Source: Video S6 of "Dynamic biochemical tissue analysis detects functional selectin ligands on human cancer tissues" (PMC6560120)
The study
The authors perfuse microspheres coated with a selectin or an antibody ("probes") over fixed sections of human tissue in a parallel plate flow chamber. They ask whether the tissue carries molecules that can bind the coating under a controlled wall shear stress.

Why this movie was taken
It is one of the controls for the P-selectin probe experiments on colon signet ring cell carcinoma from a 48-year-old patient (formalin-fixed, paraffin-embedded section). The supplement disagrees with itself about the condition: one list says P-selectin probes with EDTA (10 mM, removes calcium) introduced at 15 s; the other says probes coated with human IgG, the control protein. It is unsure which is shown. Single greyscale transmitted-light view, no fluorescent marker; the probes are polystyrene spheres about 10 µm across, seen as small dark circles over the tissue. For this figure the flow was 0.50 dyne/cm² with 250,000 probes/mL. Video for counting was captured at 10 frames per second; the playback timing of this file is not known. No clock or scale bar is visible.

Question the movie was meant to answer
How do the probes behave as they pass over the tissue under this control condition, and does that change during the clip?

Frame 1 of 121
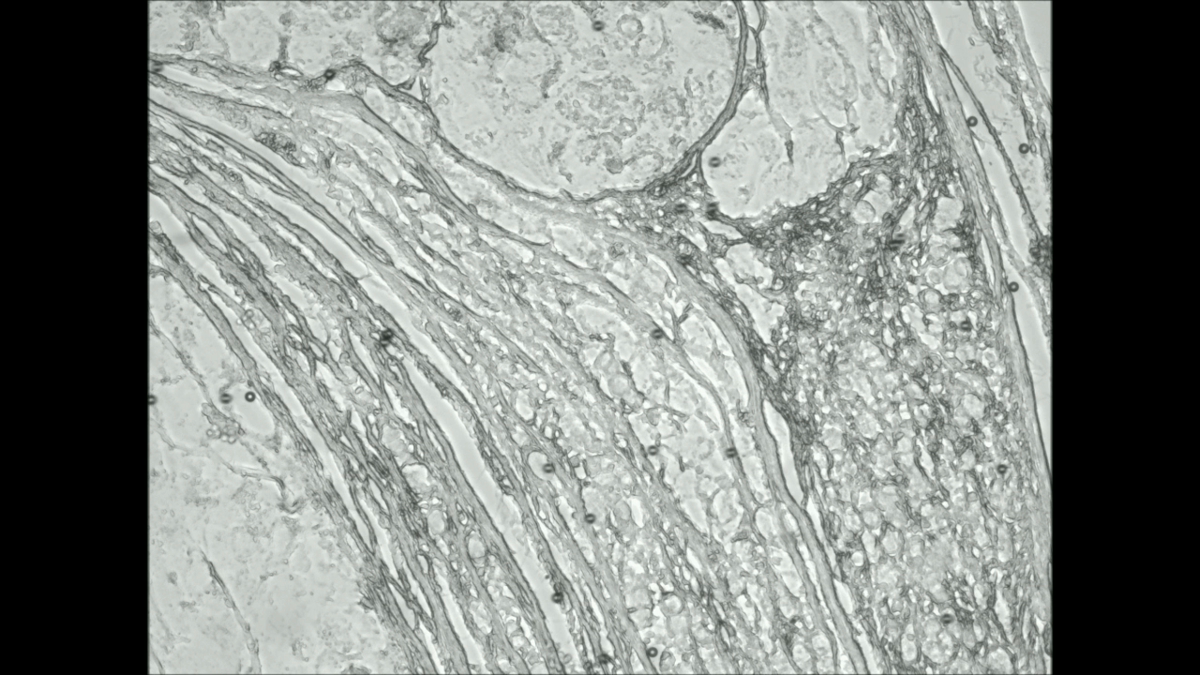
This is dead, fixed tumour tissue offered as a binding surface, so it cannot respond as living tissue would; what can change is the probes, the flow and any loosely attached material. Thin septa enclose pale, nearly cell-free compartments, probably mucin pools, beside long bands of fibrous stroma. Between them lies a dense field of rounded, clear-centred profiles, probably packed signet ring cells distended by mucin, though an unstained section cannot prove it.

In living vessels, P-selectin on activated platelets and endothelium catches passing cells through sialylated, fucosylated glycans, on PSGL-1 in leukocytes and often on mucins in carcinomas [PMC3923139]. The bonds need calcium and form and break quickly, so a captured cell slows and rolls. Here the geometry is inverted: the tissue holds any ligand and the probe carries the protein. EDTA should disable selectin bonds by removing calcium, whereas IgG should provide no selectin at all.

The study's companion recordings of this same field help to identify the control. In one, roughly a hundred probes linger, mostly over the mucin pools; in the other, about seventy do and more than half then wash off, as EDTA should make them. This clip is therefore most likely the IgG control. Roughly two dozen probes are scattered over pools, stroma and cell-rich tumour, without clustering on any of them. Several look split into stripes, probably because they moved during image capture, while crisp rings may be slower or stationary. One frame cannot separate sticking from free passage.

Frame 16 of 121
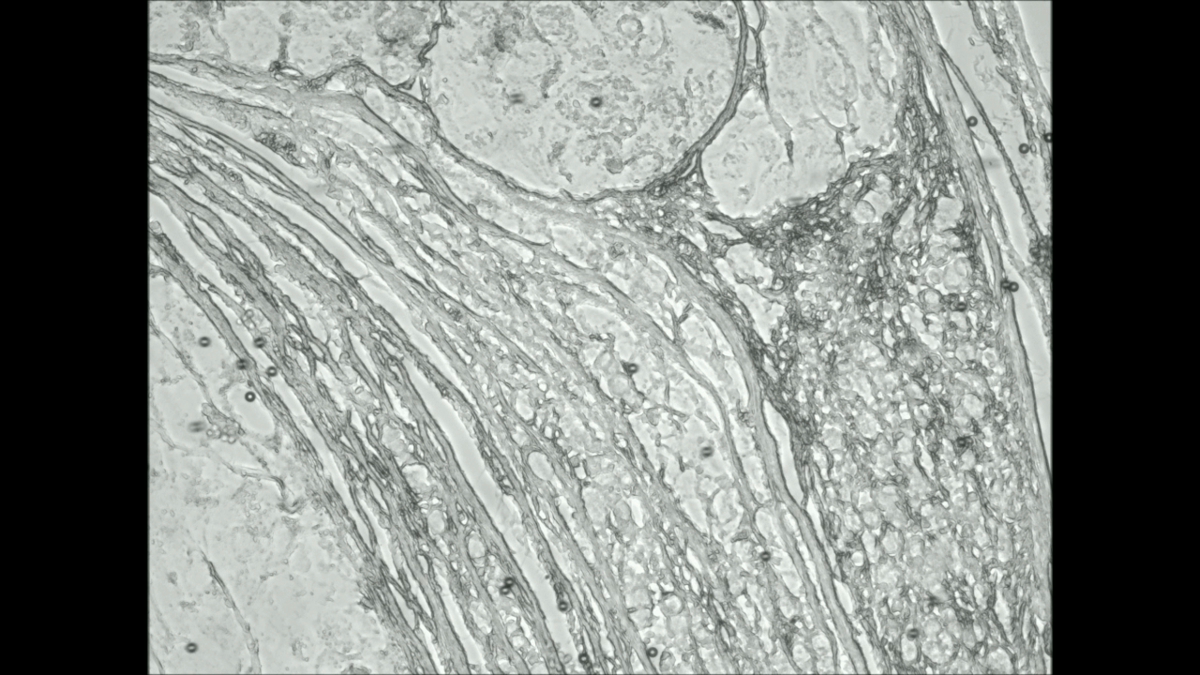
Most probes pass over the fixed tumour without being held, but two are caught in this interval. One probe just upstream in the lower stroma at the start stops there by the next frame and stays; another stops at the extreme inflow edge of the fibrous border by frame 9 and also stays. Neither creeps or rolls: each simply arrests. I see no arrest over the packed tumour cells, and drag evidently outweighs any adhesion for nearly all probes.

Five other probes were already at rest at the start: one beside the left pool, one in the lower stroma and three along the fibrous border. All resting probes are clean open rings, whereas moving ones tend to look striped. The companion P-selectin recordings of this field show probes at exactly the same five sites, still there after EDTA has released most others. Their attachment therefore outlasted the change of run and does not depend on calcium, so lodging in surface relief or nonspecific sticking is likely, and they say little about the coating tested here. A further probe now beside one of them may only be passing.

Two arrests among so many passages is what weak nonspecific contact by IgG probes should give.

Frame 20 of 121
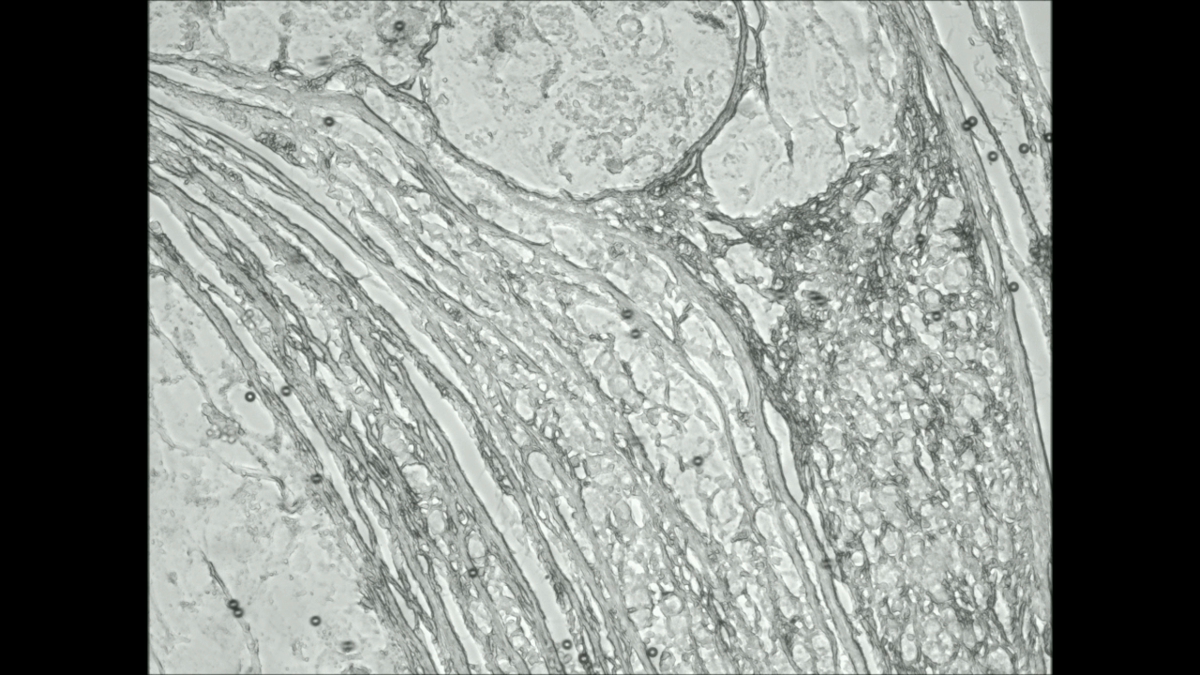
The flow carries the probes straight across the fixed tissue, and closely spaced frames now let single probes be followed. A touching pair and a lone probe behind it leave the lower stroma and keep a similar pace, the pair continuing over the neighbouring mucin pool. Another crosses the stroma higher up somewhat faster, probably because it rides farther above the surface. Their steps alternate together between about five and about ten probe diameters, a ratio of two, so this is uneven frame timing rather than stop-and-go bonding. None is caught, and no slowing is evident as they pass from stroma to pool.

The pair stays together while its axis turns, as if tumbling in shear; the two beads are probably stuck to each other, not to tissue.

All seven resting probes hold their places beside the left pool, in the lower stroma and along the opposite fibrous border. The extra probe beside one of them has gone, confirming it was passing; another now sits beside a different resting probe. Free passage of this kind is what IgG probes should show.

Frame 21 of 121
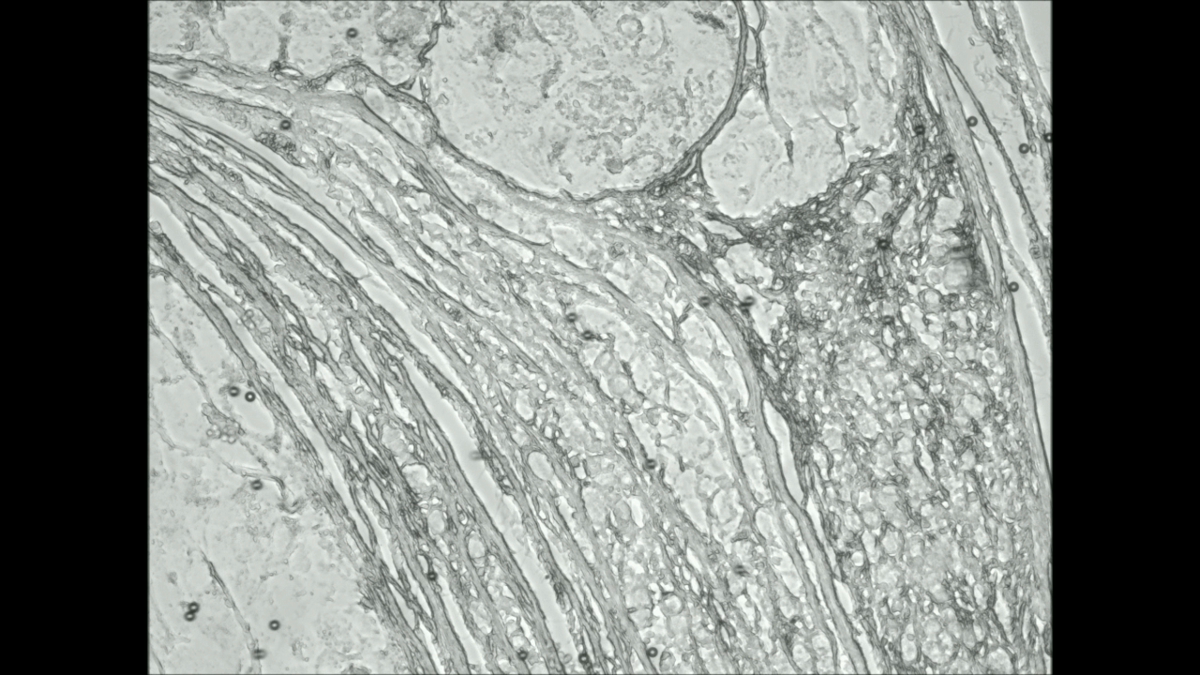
The section itself sheds material here: a dark clump of rounded profiles, several probe diameters across, leaves the inflow edge of the fibrous border, exposing the tissue beneath. A broad defocused shadow now lies about eight diameters downstream at the margin of the signet-ring field and is most likely that clump, lifted into faster fluid. Whether it was loosened tissue or aggregated probes cannot be told.

The fluid carries the probes over tumour cells as freely as over pools and stroma. In this one step, the two probes crossing the packed signet-ring field advance about four to five probe diameters, roughly matching those over the left pool and stroma, so any ligand on the cells is not measurably slowing them. The smeared, striped probes go up to twice as far, probably because they ride higher in the shear gradient.

One probe passes the resting probe beside the left pool without stopping. Along the fibrous border, the companion of another resting probe is swept off, so it too was only passing. The seven resting probes hold, four along that border, two in the lower stroma and one beside the left pool; even the loss of the clump from the same border did not dislodge them.

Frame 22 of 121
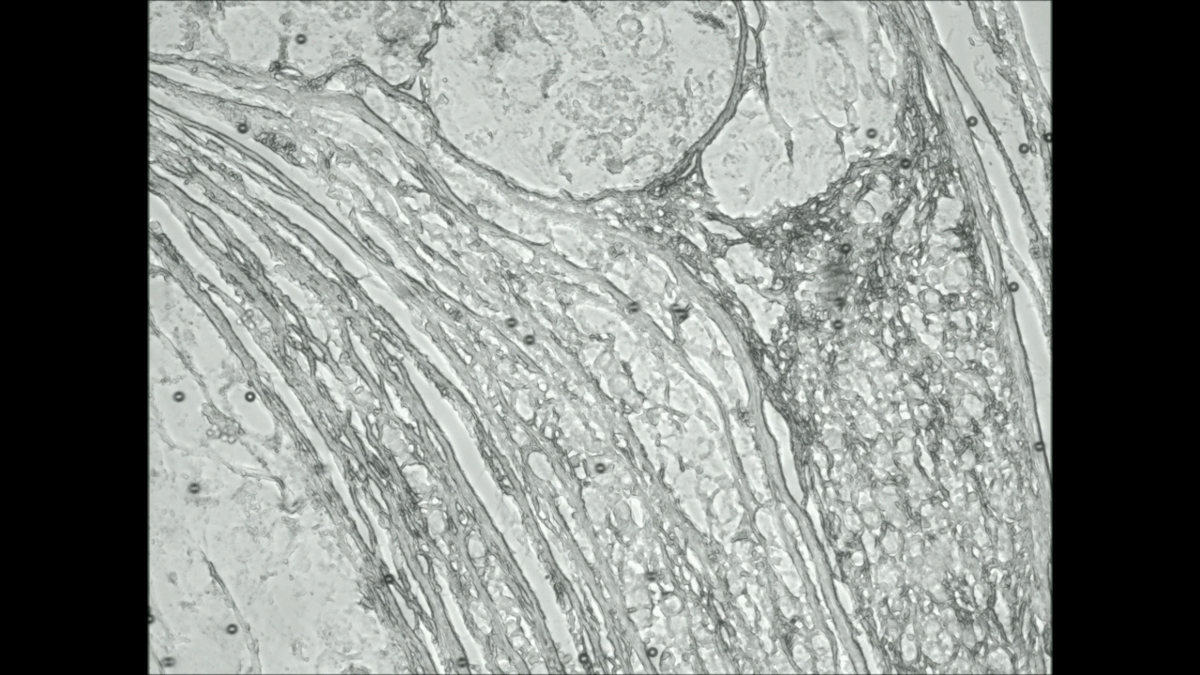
The probes keep sliding over the fixed tumour at the pace the fluid sets, with no sign of bonding. Those crossing the packed, cell-rich tissue move about four to five probe diameters in this step, like the slower ones over the left pool and stroma, so the tumour cells still impose no extra drag. Striped probes, including two over the central stroma, go about six to nine diameters. The broad, defocused shadow over the tumour cells is the clump shed from the fibrous border, now about thirteen diameters farther on. So large a body outrunning every nearby probe must be riding high in the channel, which supports height in the shear gradient, not tissue chemistry, as the source of the speed differences.

The seven resting probes all hold, and the probe that was beside the left-pool one has moved well clear. A new probe lies on the fibrous border near the inflow side; whether it is caught or just entering needs later frames.

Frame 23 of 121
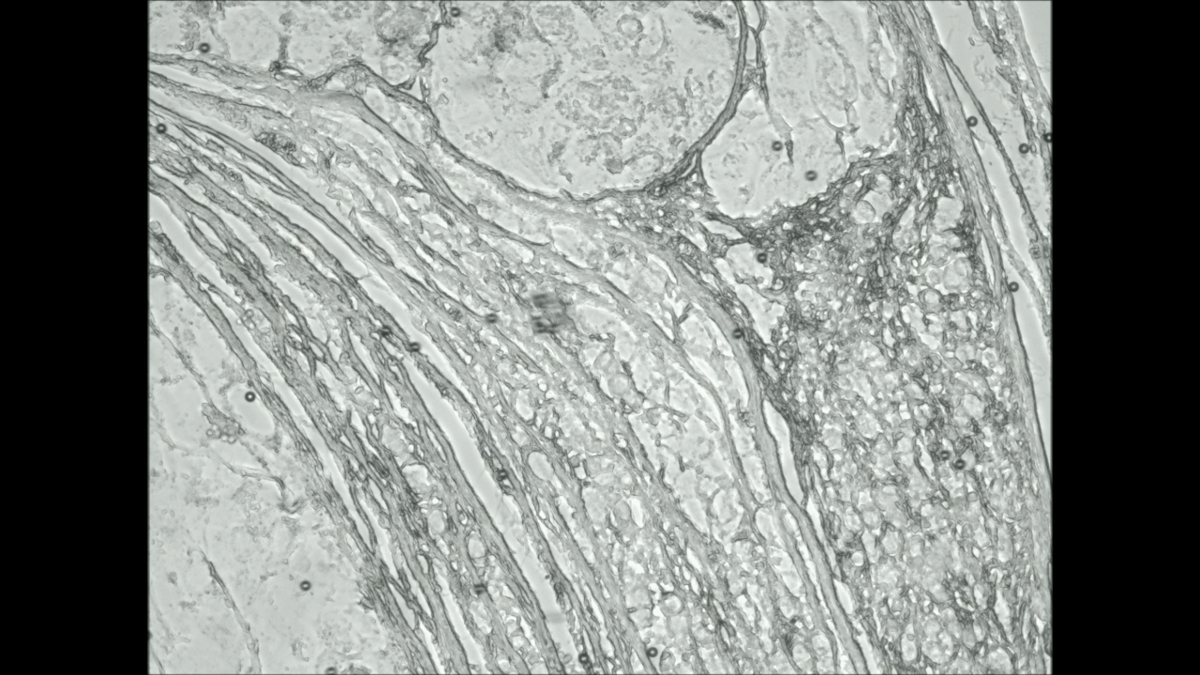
The probes are still carried by the flow rather than held by the fixed tissue. The new probe on the fibrous border, left open last time, was only passing: that spot is empty and two neighbouring probes now lie downstream over the signet-ring field, probably that one and another that has just entered.

The slower probes move about eight to ten diameters, roughly double the previous step, over tumour cells, stroma and pools alike. Two that cross from the tumour margin and border onto the adjoining pool keep their spacing almost unchanged. The shed clump, now clearly a ragged mass several diameters across, travels nearly 30 diameters, about three times their distance. Because all steps lengthen together, uneven frame timing explains this better than faster flow or broken bonds.

All seven resting probes stay put, so whatever holds them withstands this shear, probably nonspecific adhesion or lodging. No new capture appears, as expected for probes carrying IgG.

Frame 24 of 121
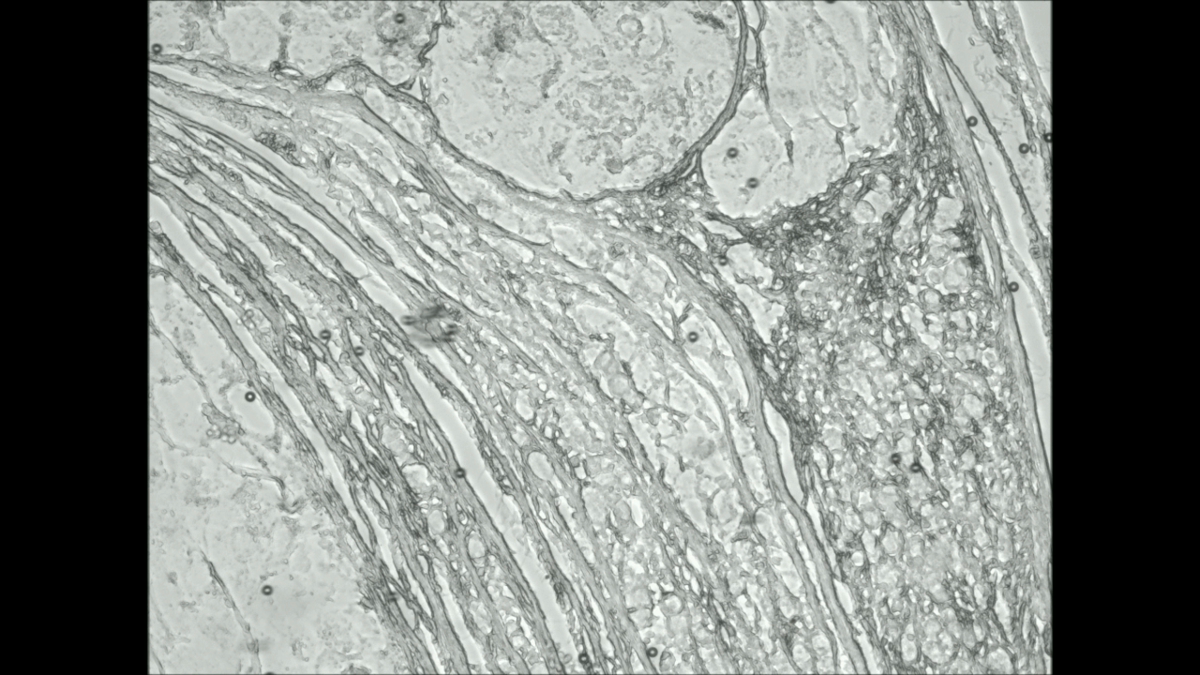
The probes remain carried by the flow, with none newly held by the fixed tissue. Most fall back to about four to six diameters in this step, half the last one, and the shed clump falls in proportion to about twelve. It still outruns the slower probes nearly threefold. A change shared by bodies at all heights supports uneven frame timing; broken and re-formed bonds would slow only those touching tissue.

Neighbouring probes now drift apart or together. Over the signet-ring field the leading one gains slightly on its follower, while over the upper pool the follower catches up. Small differences in height above the section probably explain this, since both gaps change within one tissue type. The slowest movers lie over the left mucin pool and beside the tumour border, so the tumour cells again impose no special drag.

All seven resting probes hold. This absence of rolling fits the IgG control.

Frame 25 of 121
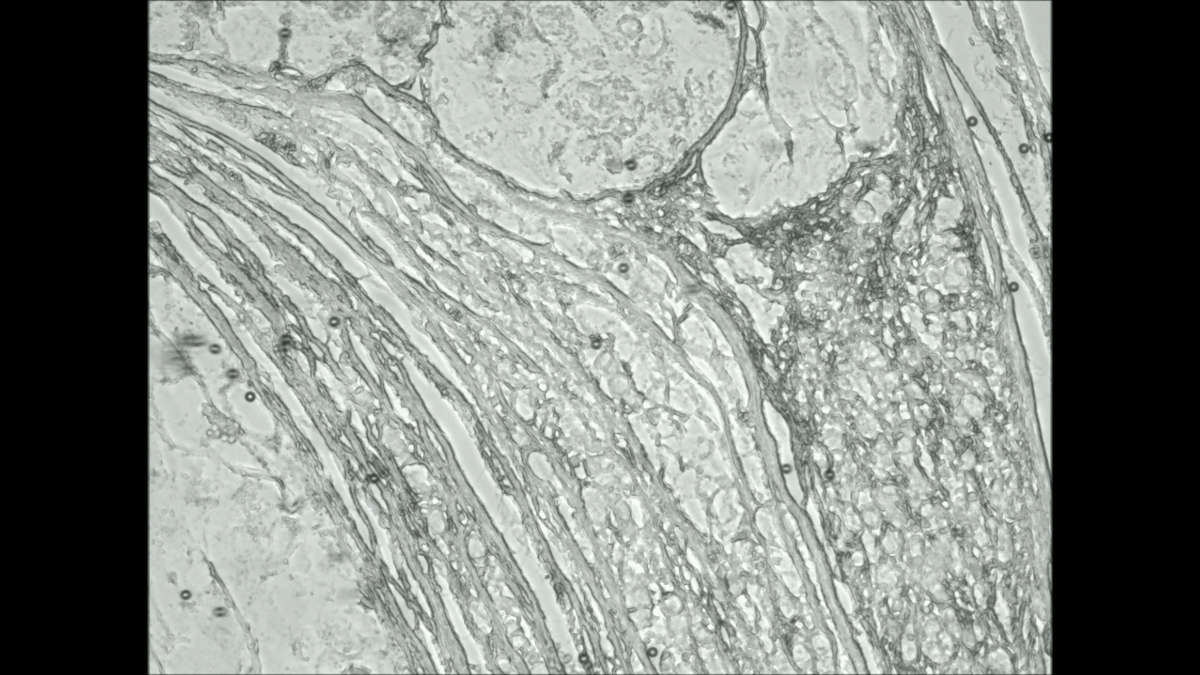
The fluid again carries every mobile probe across the fixed section, and none is newly held. Tracked probes advance about eight to twelve diameters over signet-ring tissue, stroma and pools, roughly twice the last step. The shed clump advances about 25 and reaches the left pool. This repeats the short-long alternation at all heights, so uneven frame timing still explains it better than any change in adhesion.

As the clump goes by, a small fold of loose tissue on the stroma beside the left pool, unchanged in every frame until now, shifts. The clump or its wake probably tugged it, though contact is not seen. The surface the probes meet is thus being reshaped there.

Small speed differences persist. The upper-pool follower has drawn level with its leader as both cross the septum into the neighbouring pool, and neither is delayed there. Over the signet-ring field the leader has roughly doubled its gap. Different heights above the section probably explain both. Two probes newly apparent over the stroma were probably hidden within the clump's shadow before.

Two others pass the resting probe beside the left pool without joining it. All seven resting probes hold.

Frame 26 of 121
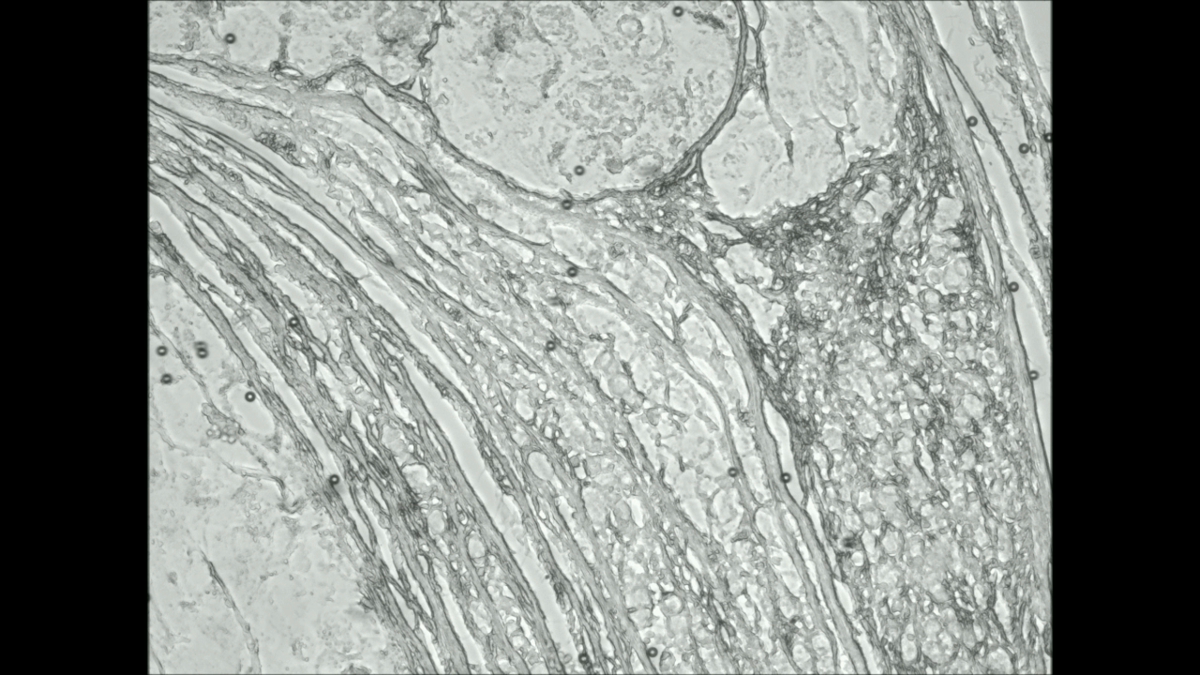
The flow still carries the mobile probes over the fixed tissue, and no capture is evident. Most advance about four to six diameters, half the last step, and a striped one leaving the stroma for the left pool goes about eight. This is the expected short step, so uneven frame timing again explains the slowdown. The shed clump has left view, and the loose fold beside the left pool has settled into a new shape.

The two probes from the signet-ring field keep separating, and the leader has now crossed the fibrous band. Near the upper pool, the probe along its lower septum moves past the one over mucin. Differing heights above the section probably explain both; neither boundary holds a probe. The striped one now appears as two overlapping rings, possibly two beads travelling together.

A new probe lies on the fibrous border near the inflow side, and a blurred one lies over the tumour cells. Earlier border arrivals passed on, so later frames must show whether these stop. All seven resting probes hold.

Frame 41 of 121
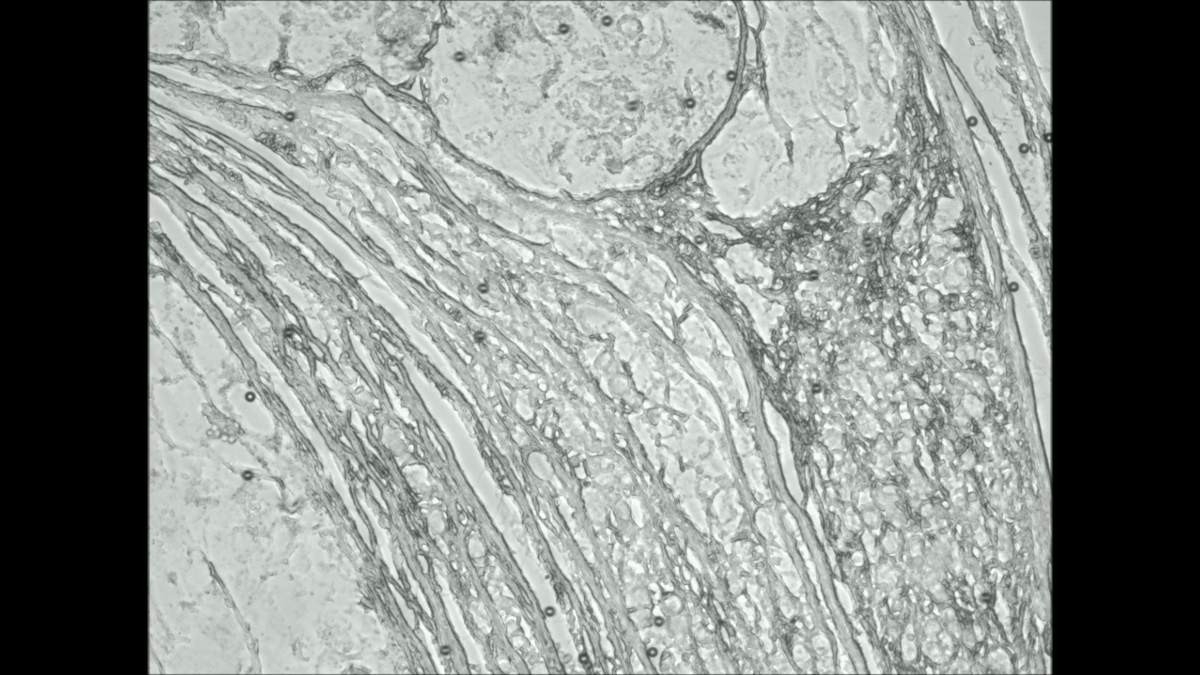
The probes still travel at the fluid's pace, and the fixed tissue holds no new ones for long, but one is checked briefly. Leaving the stroma for the left pool, it slows to little more than half the usual pace, then all but stops for one frame just downstream of the resting bead there, beside raised material in the pool, and moves on by the next. It also swerves, as a bead rounding an obstacle would; a fleeting tether is possible but less likely.

Two others cross the central stroma side by side with their spacing nearly constant, advancing about fifteen diameters over two frames. The overlapping rings that precede them, possibly two beads, and another probe entering the left pool go about as far. This equals one short step plus one long step, so the flow has not changed.

Both arrivals left open earlier, the one on the fibrous border and the blurred one over the tumour cells, are gone, so neither stayed bound. Several probes now lie over the upper mucin pool, where a loose group has just drifted in; they keep moving, so this is chance delivery, not accumulation on mucin. In the companion P-selectin recording these pools hold most of the lingering probes, so their emptiness here is the clearest mark of a non-binding coating.

All seven resting probes remain.

